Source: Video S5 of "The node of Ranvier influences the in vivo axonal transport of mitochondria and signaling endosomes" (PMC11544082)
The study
The authors expose the sciatic nerve of live, anaesthetised adult mice and film organelles moving inside single axons by confocal time-lapse microscopy, focusing on the node of Ranvier, a short unmyelinated stretch between longer, wider internodes.

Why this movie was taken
It is an example of individual signaling endosomes travelling in the region of a node. The mouse is ChAT.eGFP, otherwise untreated, so the motor axon is green. Magenta is HcT, a fluorescently labelled, non-toxic fragment of tetanus toxin injected into a leg muscle at least 4 h earlier; nerve endings take it up and it marks signaling endosomes. The muscle injected is not stated for this movie. Single panel; the arrow shows that retrograde (towards the cell body) is right to left. Circles are drawn around magenta spots; the caption does not explain them. Frame interval 0.45 s, acquisition time 41 s, playback 25 fps, scale bar 10 µm. There is no running clock, and the first and last frames look alike, so the clip may repeat.

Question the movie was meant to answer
What paths do individual signaling endosomes take along the axon in the region of a node of Ranvier?

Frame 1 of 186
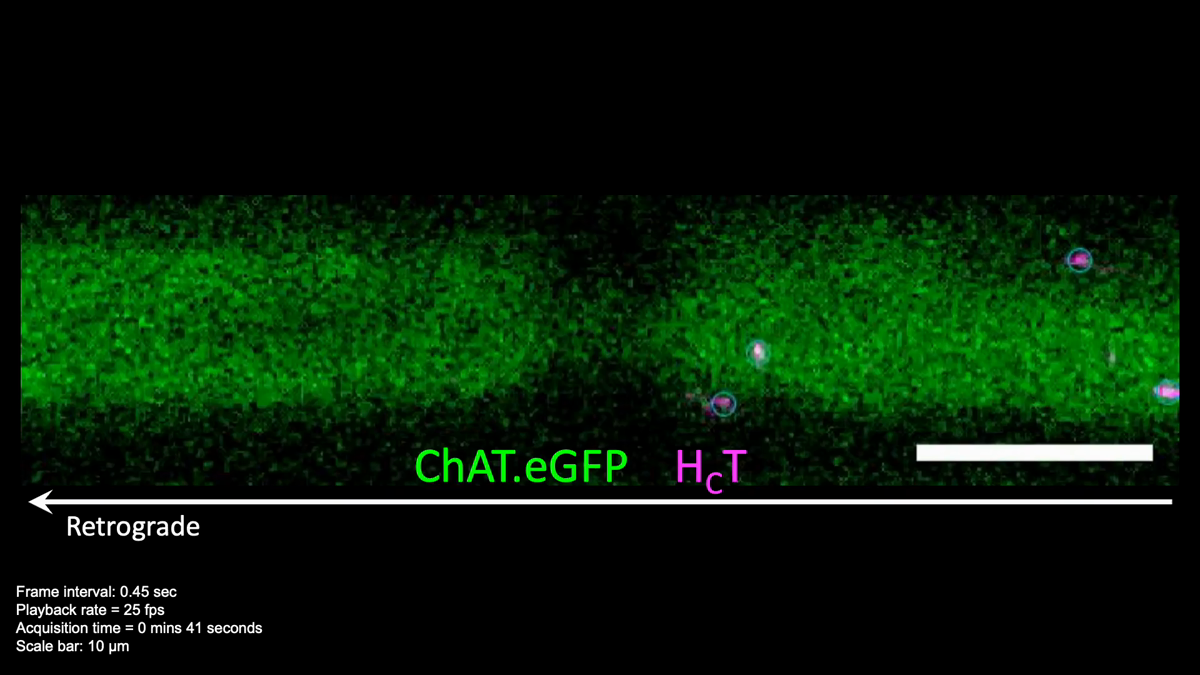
A motor axon in the living sciatic nerve is carrying signaling endosomes from muscle toward its cell body in the spinal cord. Nerve terminals internalise HcT together with neurotrophin receptors. From other work, cytoplasmic dynein then hauls these endosomes along microtubules, whose minus ends point toward the soma, delivering survival signals over centimetres. Cytosolic eGFP fills this cholinergic axon, revealing two internodes, the one on the soma side roughly 7 µm wide, and between them a zone where the signal almost disappears. That zone is the node of Ranvier, where the axon constricts; in other myelinated fibres neurofilaments are several-fold fewer there than in the internode (PMC7954336), so transport tracks must converge into a much smaller cross-section. The loss of eGFP probably reflects this thinner cytoplasm, perhaps partly outside the focal plane, rather than a break in the axon.

The movie asks how endosomes spread across a wide internode get through this narrow passage. At this moment all four circled HcT endosomes lie on the muscle side: two close to the node, one inside the axon and one at its dim margin, and two farther back near opposite edges. A fifth, much fainter HcT spot sits uncircled in the core of the muscle-side internode. They are discrete, well-separated carriers, starting from different lateral positions. One still frame cannot show which are moving, or prove that the marginal ones belong to this axon.

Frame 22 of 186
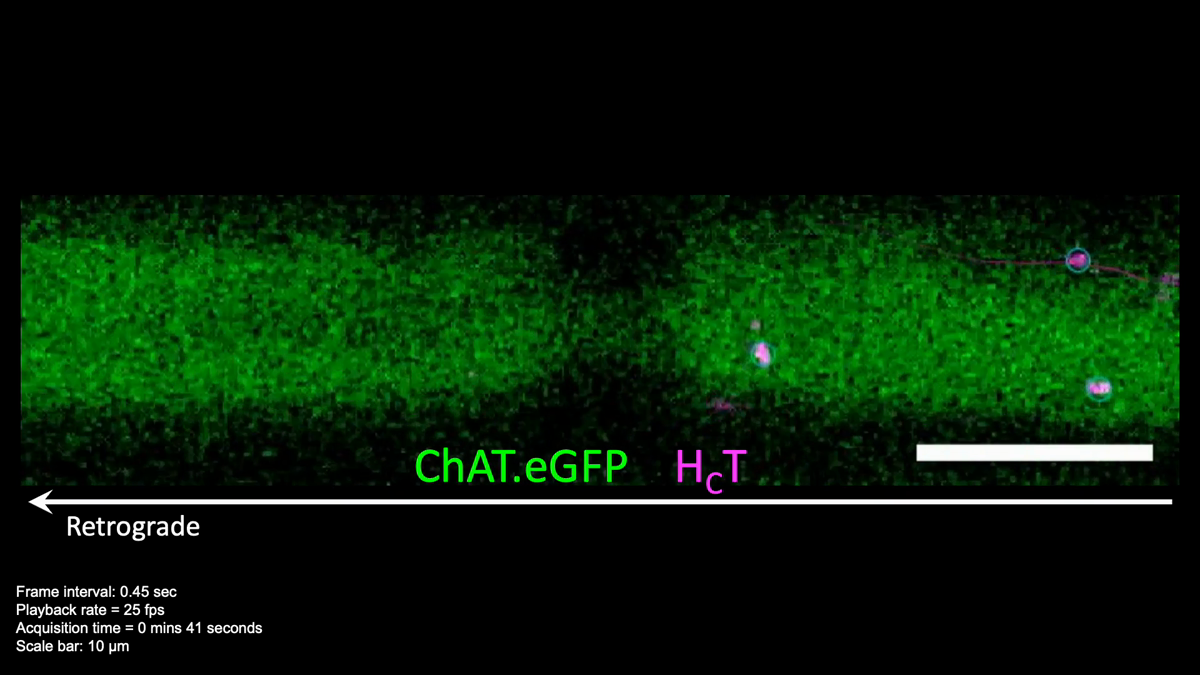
Transport here is heterogeneous: while most bright signaling endosomes hold still, a much fainter one runs through the core of the muscle-side internode. It covers about 15 µm toward the soma at roughly 3.3 µm/s, flickering in and out of view as a small carrier near the edge of the focal plane would, and arrives beside the parked endosome just before the node, about 1 µm to one side of it. These speeds assume that each image is shown twice, so one 0.45 s acquisition spans two frames, which fits the stated 41 s.

The bright endosome that started farthest back, near one edge, moves about 3 µm at around 1.6 µm/s, then pauses. Such run-and-pause motion fits dynein teams pulling and then detaching or meeting an obstacle, though the motors are not visible.

The bright endosome inside the axon just before the node, the one at its dim margin and the one near the opposite edge stay essentially in place. They could be stalled carriers or, at the margins, HcT outside this axon; the node-adjacent marginal one loses its circle but remains faintly visible.

Fresh HcT signal appears at the muscle end of that opposite edge. The thin line there is probably a drawn track, not a membrane tubule. No endosome has yet been followed through the node.

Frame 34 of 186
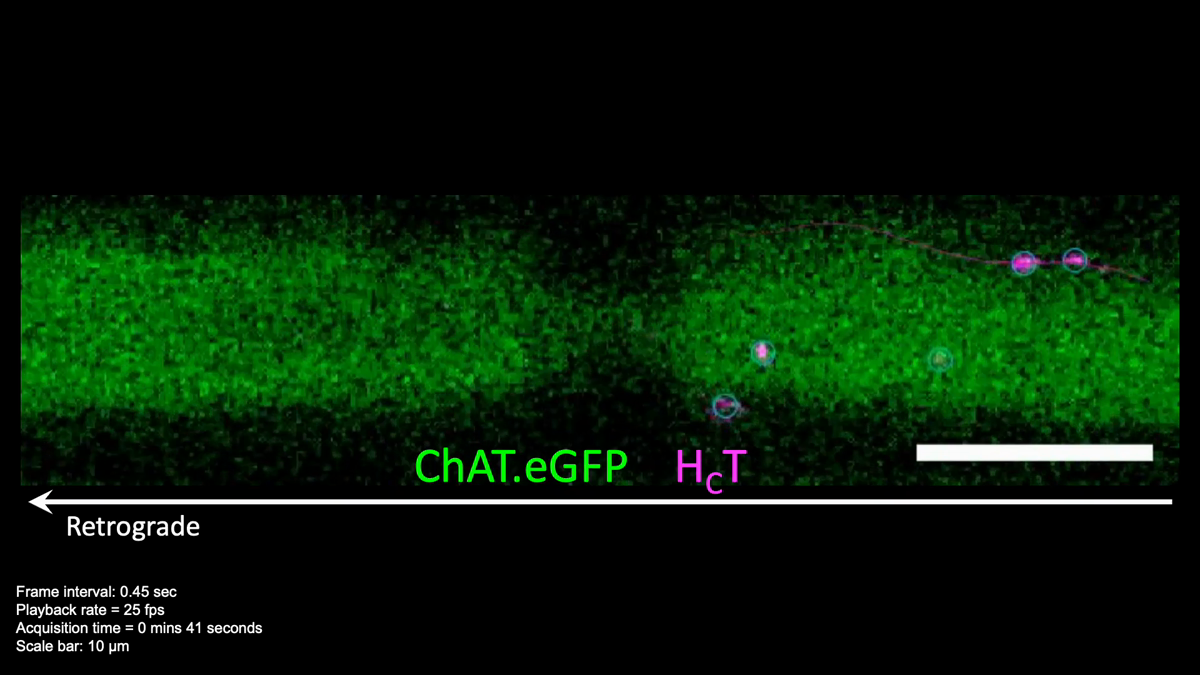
Two signaling endosomes now run toward the soma on separate paths in the muscle-side internode while their parked neighbours stay put. The carrier that had paused resumes, covering nearly 7 µm at about 2.6 µm/s on average. It advances in uneven steps and drifts about 1 µm from the edge toward the axon's core. Its HcT signal fades as it goes, probably because it is leaving the focal plane rather than losing cargo.

The fresh HcT at the opposite edge proves to be a second endosome arriving. It reaches the stationary carrier there, slows while the two overlap, and then a bright endosome emerges about 2 µm ahead. Overtaking is the simplest reading, perhaps on a neighbouring microtubule, but a swap of roles cannot be excluded. Directed motion along this margin makes free HcT outside axons unlikely, though an eGFP-negative neighbouring axon remains possible.

The faint core runner slows briefly beside the parked endosome, then moves about 1.5 µm to the mouth of the node and becomes too dim to follow. A faint, broken HcT signal appears in the neck a few acquisitions later, so it is probably entering, but the crossing is not resolved. The node-adjacent endosomes hold still.

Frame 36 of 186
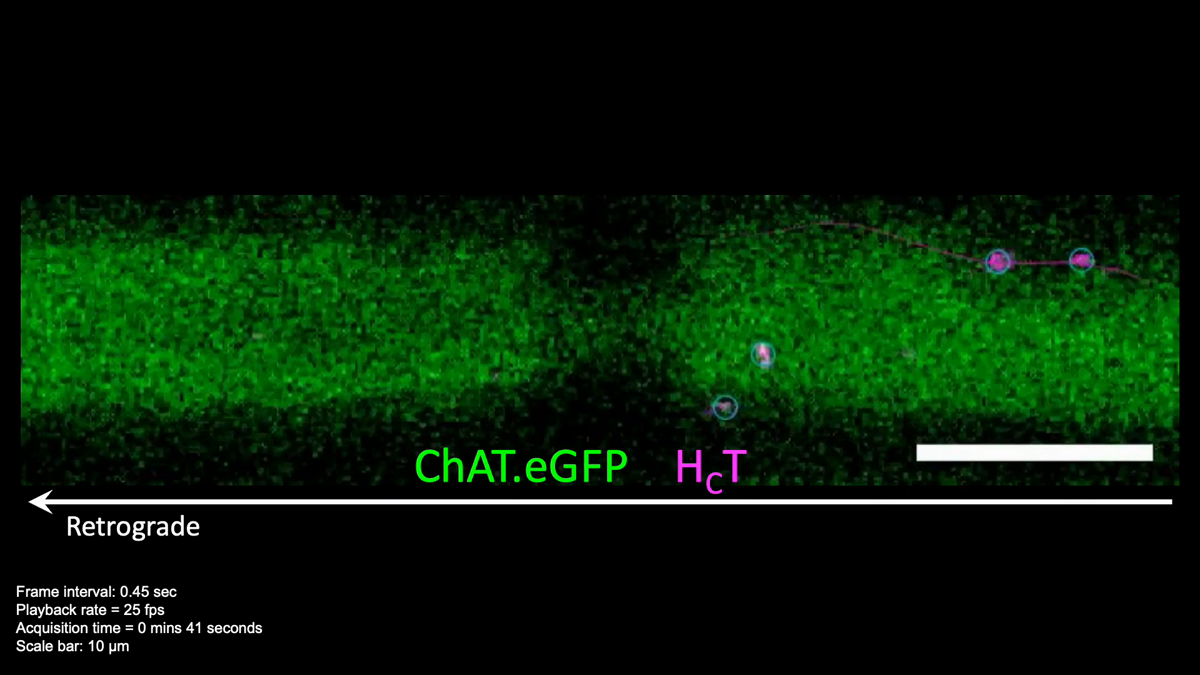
Two signaling endosomes keep running toward the soma while the others stay parked. Along the internode margin, the leading carrier moves about 1.1 µm in a single 0.45 s acquisition, roughly 2.4 µm/s. The HcT endosome behind it stays put apart from a slight backward shift, too small to call a reversal. Their gap widens from about 2 to 3.5 µm, so the two probably have independent motors, with dynein engaged on one and the other paused or tethered.

In the axon's core, the fading carrier has lost its circle, but a faint HcT spot about 1.4 µm nearer the node, about 3 µm/s in this one acquisition, is probably the same endosome, still running as it leaves the focal plane.

The node-adjacent endosomes remain still, the marginal one dimmer, and no carrier demonstrably crosses the node.

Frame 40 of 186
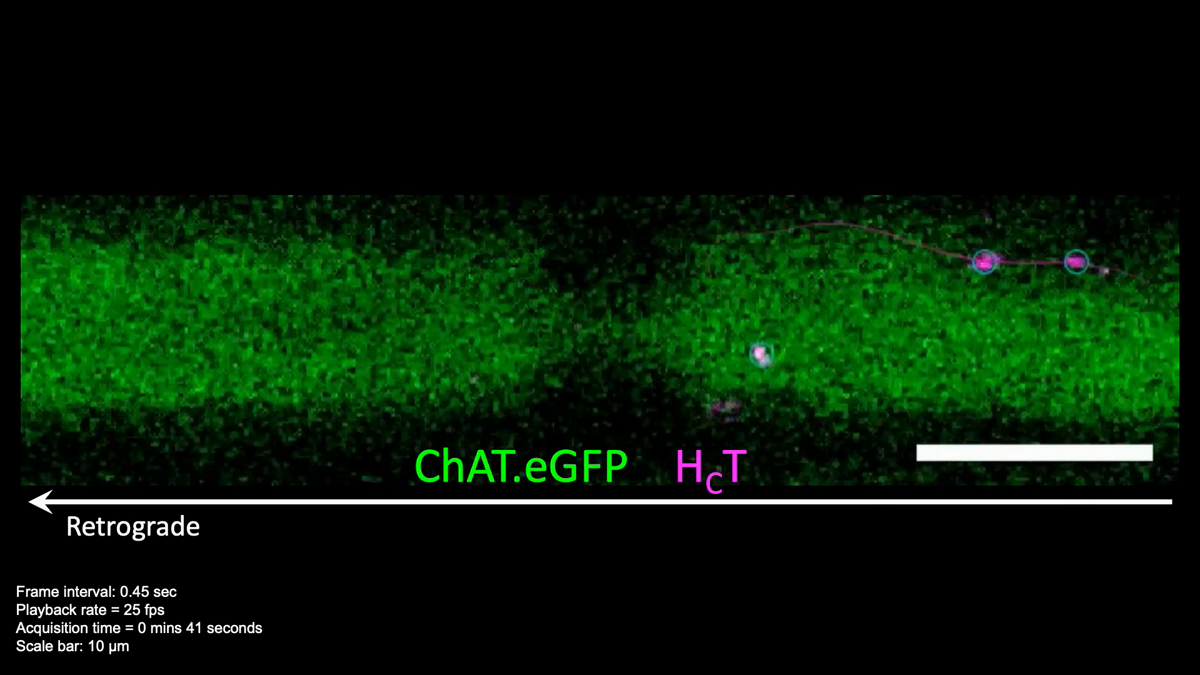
The signaling endosomes along the internode margin are losing momentum: the leading carrier takes one more step of about 0.6 µm toward the soma, around 1.3 µm/s, and then holds still. Its HcT signal spreads and dims on that step, then is compact and bright again at the same place, as a carrier shifting slightly in depth would look; no cargo needs to be lost. The endosome behind advances only about 0.2 µm, within the jitter, so it is still paused. A faint HcT spot about 1.2 µm behind it brightens; it has sat there without moving since the opening, so it is another parked carrier or residual HcT on the same path rather than a new arrival.

The bright endosome before the node stays parked, its marginal neighbour remains as a faint, uncircled spot, and the core runner can no longer be followed. No crossing is clearly visible.

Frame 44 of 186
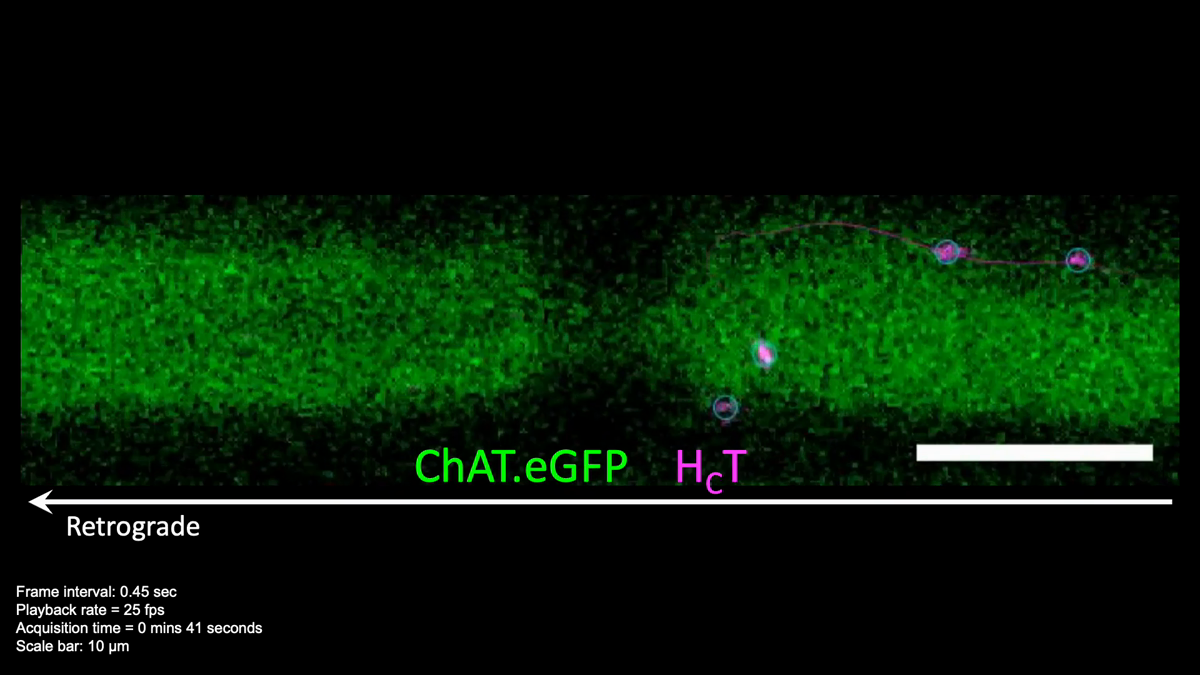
The leading signaling endosome on the internode margin was only pausing: after holding for about one more acquisition it runs again, about 1.6 µm toward the soma. That is roughly 3.4 µm/s if the jump took one 0.45 s acquisition, though the spread-out HcT spot makes its position uncertain. The loss of momentum I described earlier was therefore a short stop, probably dynein briefly disengaging or meeting an obstacle and then re-engaging. The carrier also shifts about 0.4 µm outward, roughly following the slope of the eGFP boundary. This suggests a path near the axon's surface and makes a neighbouring axon somewhat less likely.

The endosome behind stays paused, so their gap grows to about 5.5 µm, further support for independent motor engagement. The faint stationary spot just behind it dims again in place.

Both node-adjacent endosomes remain parked, the marginal one circled again. In the soma-side internode one faint HcT speck holds its position to within a few tenths of a micrometre, so it shows no crossing either.

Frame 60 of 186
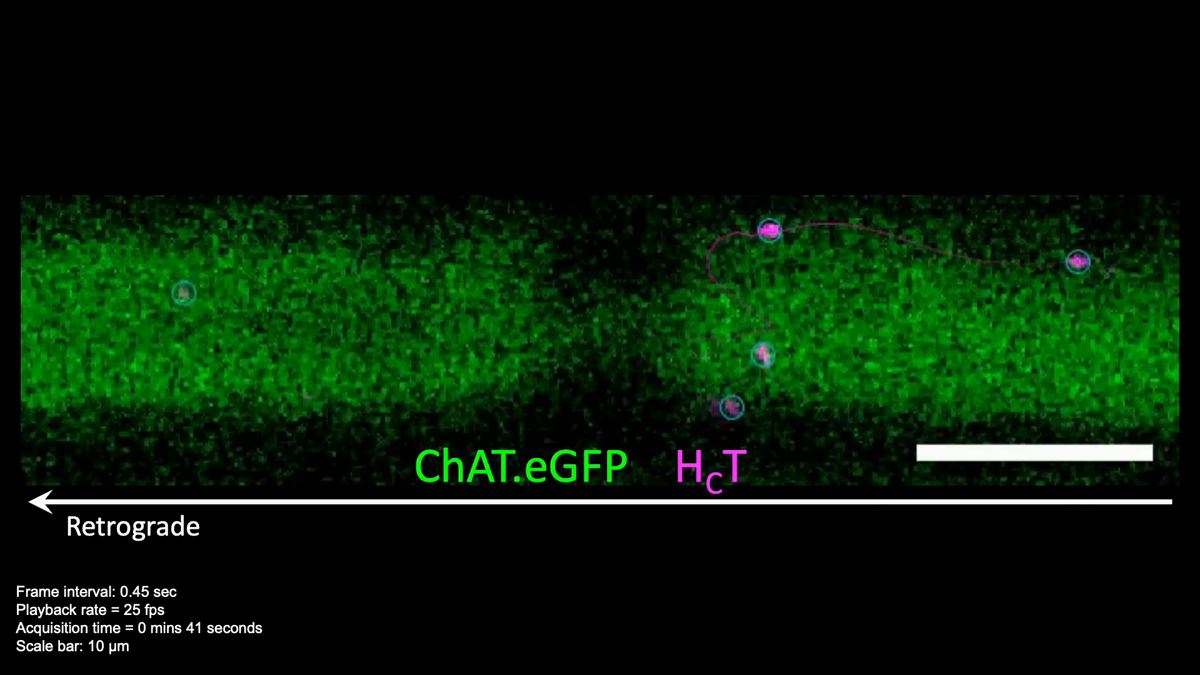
The margin signaling endosome now makes a sustained run to the edge of the node, as expected of persistently engaged dynein. It covers about 7.5 µm in roughly 3.6 s (about 2 µm/s). It bows outward by about 1 µm, then turns slightly inward, tracking the dim eGFP border as the muscle-side internode widens, which supports a microtubule path just beneath the surface of this axon. The drawn track ahead curves into the axon's core, but the endosome has not gone there yet.

In the soma-side internode, an HcT endosome becomes visible about 3 µm beyond the neck and travels nearly 12 µm toward the soma at about 3.7 µm/s, nearly twice as fast. It is probably the faint core runner that reached the node's mouth about 4.5 s earlier: linking the two sightings needs an average of only about 2.4 µm/s, whereas the later, lost core runner would have needed around 8 µm/s. The node crossing itself was too dim to follow, so a carrier arriving from another depth remains possible.

The trailing endosome remains paused, now about 13 µm behind the leader. Both node-adjacent endosomes stay parked, so their stalling does not block traffic along the margin.

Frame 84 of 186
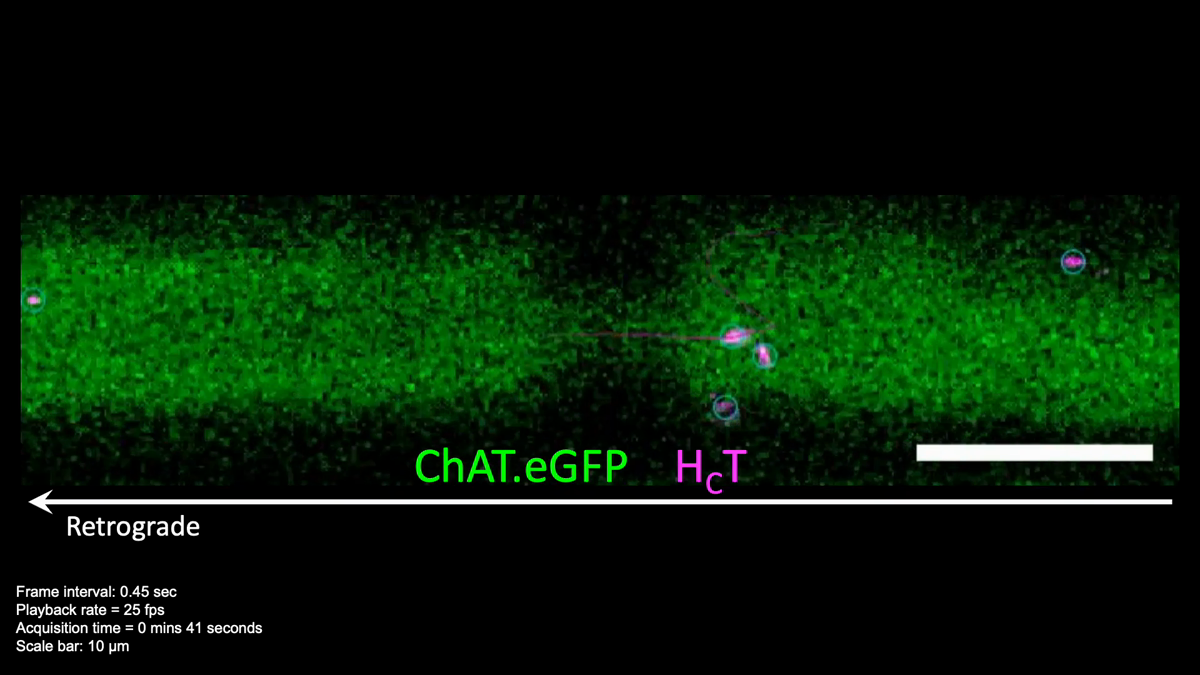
The margin signaling endosome does not funnel straight into the node; it detours across the mouth of the muscle-side internode. It advances about 2.7 µm more, rounding the internode's end, then cuts some 3 µm into the eGFP-filled core while backtracking nearly 3 µm toward the muscle (about 2.3 µm/s). Beside the parked bright endosome it turns again, moving about 1.6 µm toward the soma at roughly 1 µm/s, now in line with the node. Entry into the core makes my neighbouring-axon alternative unlikely for this carrier.

The reversal exceeds jitter. It could reflect kinesin briefly winning over dynein, or transfer onto an oblique or looping microtubule; neither is visible. The detour probably moves the carrier from peripheral tracks to ones entering the constriction, but it has not crossed; only the drawn track continues through.

The soma-side runner reverses too: it stops about 2 µm farther on, dims, drifts back about 1.6 µm toward the muscle at roughly 0.7 µm/s, then turns and runs out toward the soma at about 3.5 µm/s. Reversal is therefore not peculiar to the node's mouth. The trailing and node-adjacent endosomes stay parked.

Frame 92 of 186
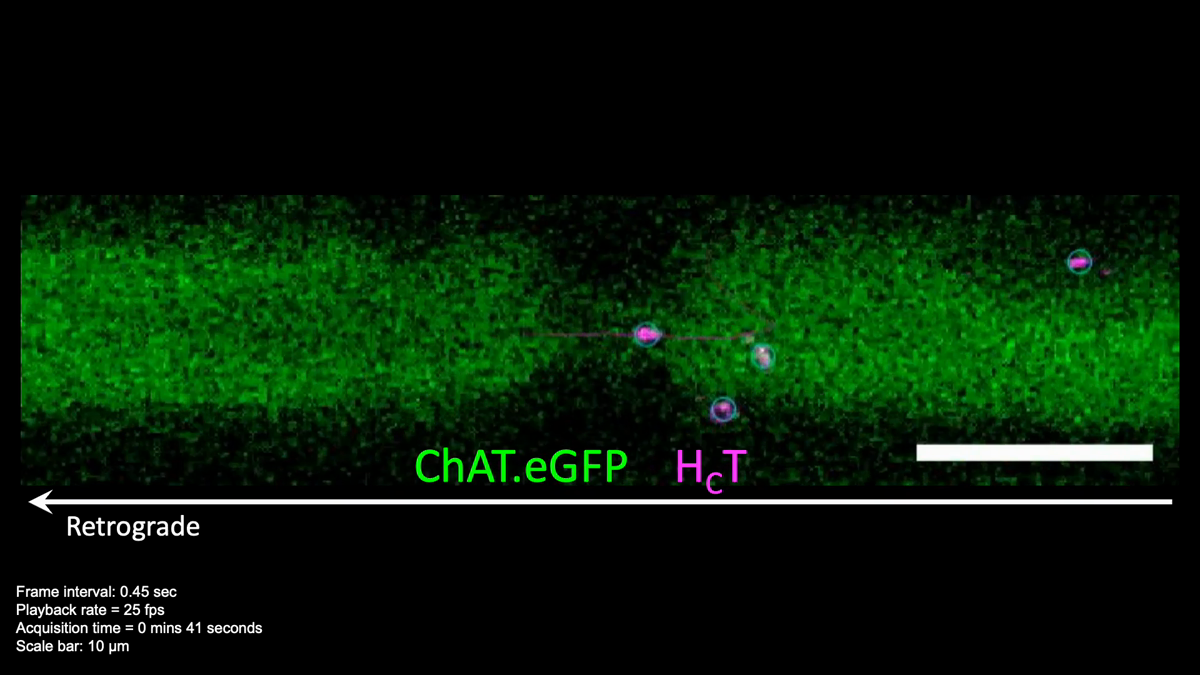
The axon is now delivering this signaling endosome into the node itself: after its detour, the carrier leaves the muscle-side internode and enters the constriction. It runs about 3.7 µm toward the soma in four acquisitions, at about 2-2.5 µm/s for three steps and then nearer 1.2 µm/s on the last. One short step is not enough to show that the node slows it. The path is almost straight along the axon's midline, with no further reversal, as expected if dynein is again dominant on a microtubule running through the neck.

Its HcT spot stays bright and compact where eGFP is faint, so at least part of the constriction lies in the focal plane. That favours thin cytoplasm over defocus as the main cause of the eGFP loss. The carrier is inside the node, but has not yet come out.

The parked bright endosome stays behind, as do the marginal and trailing ones, so a stalled neighbour did not block entry. The soma-side runner is gone, probably out of the field.

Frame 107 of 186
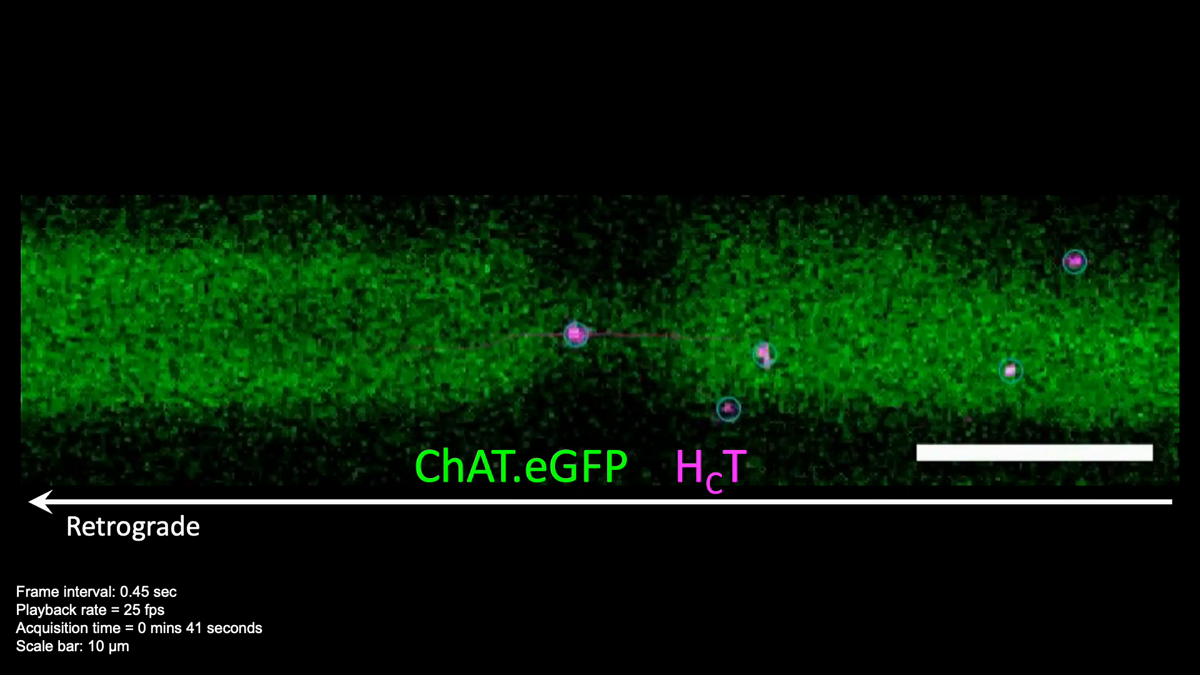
The constricted axon now appears to slow its cargo: the signaling endosome inside the node stays on an almost straight midline path but advances only about 3 µm in some 3.4 s, averaging 0.9 µm/s, less than half its entry speed. It runs, nearly halts for about 1 s around mid-interval, then resumes, reaching the soma-side end of the neck without yet entering the full-width internode. The short last step I noted earlier was therefore probably the start of a real slowdown.

Meanwhile a new HcT endosome enters from the muscle side and covers nearly 7 µm through the axon's core at about 3 µm/s. A general loss of energy or dynein activity across the axon is thus unlikely. Packed neurofilaments or other organelles in the neck could hinder the first carrier, but an ordinary dynein pause that happened to fall here is also possible; one endosome cannot settle it. HcT dims during the pause and recovers, probably from a small depth shift.

The node-adjacent and trailing endosomes remain parked.

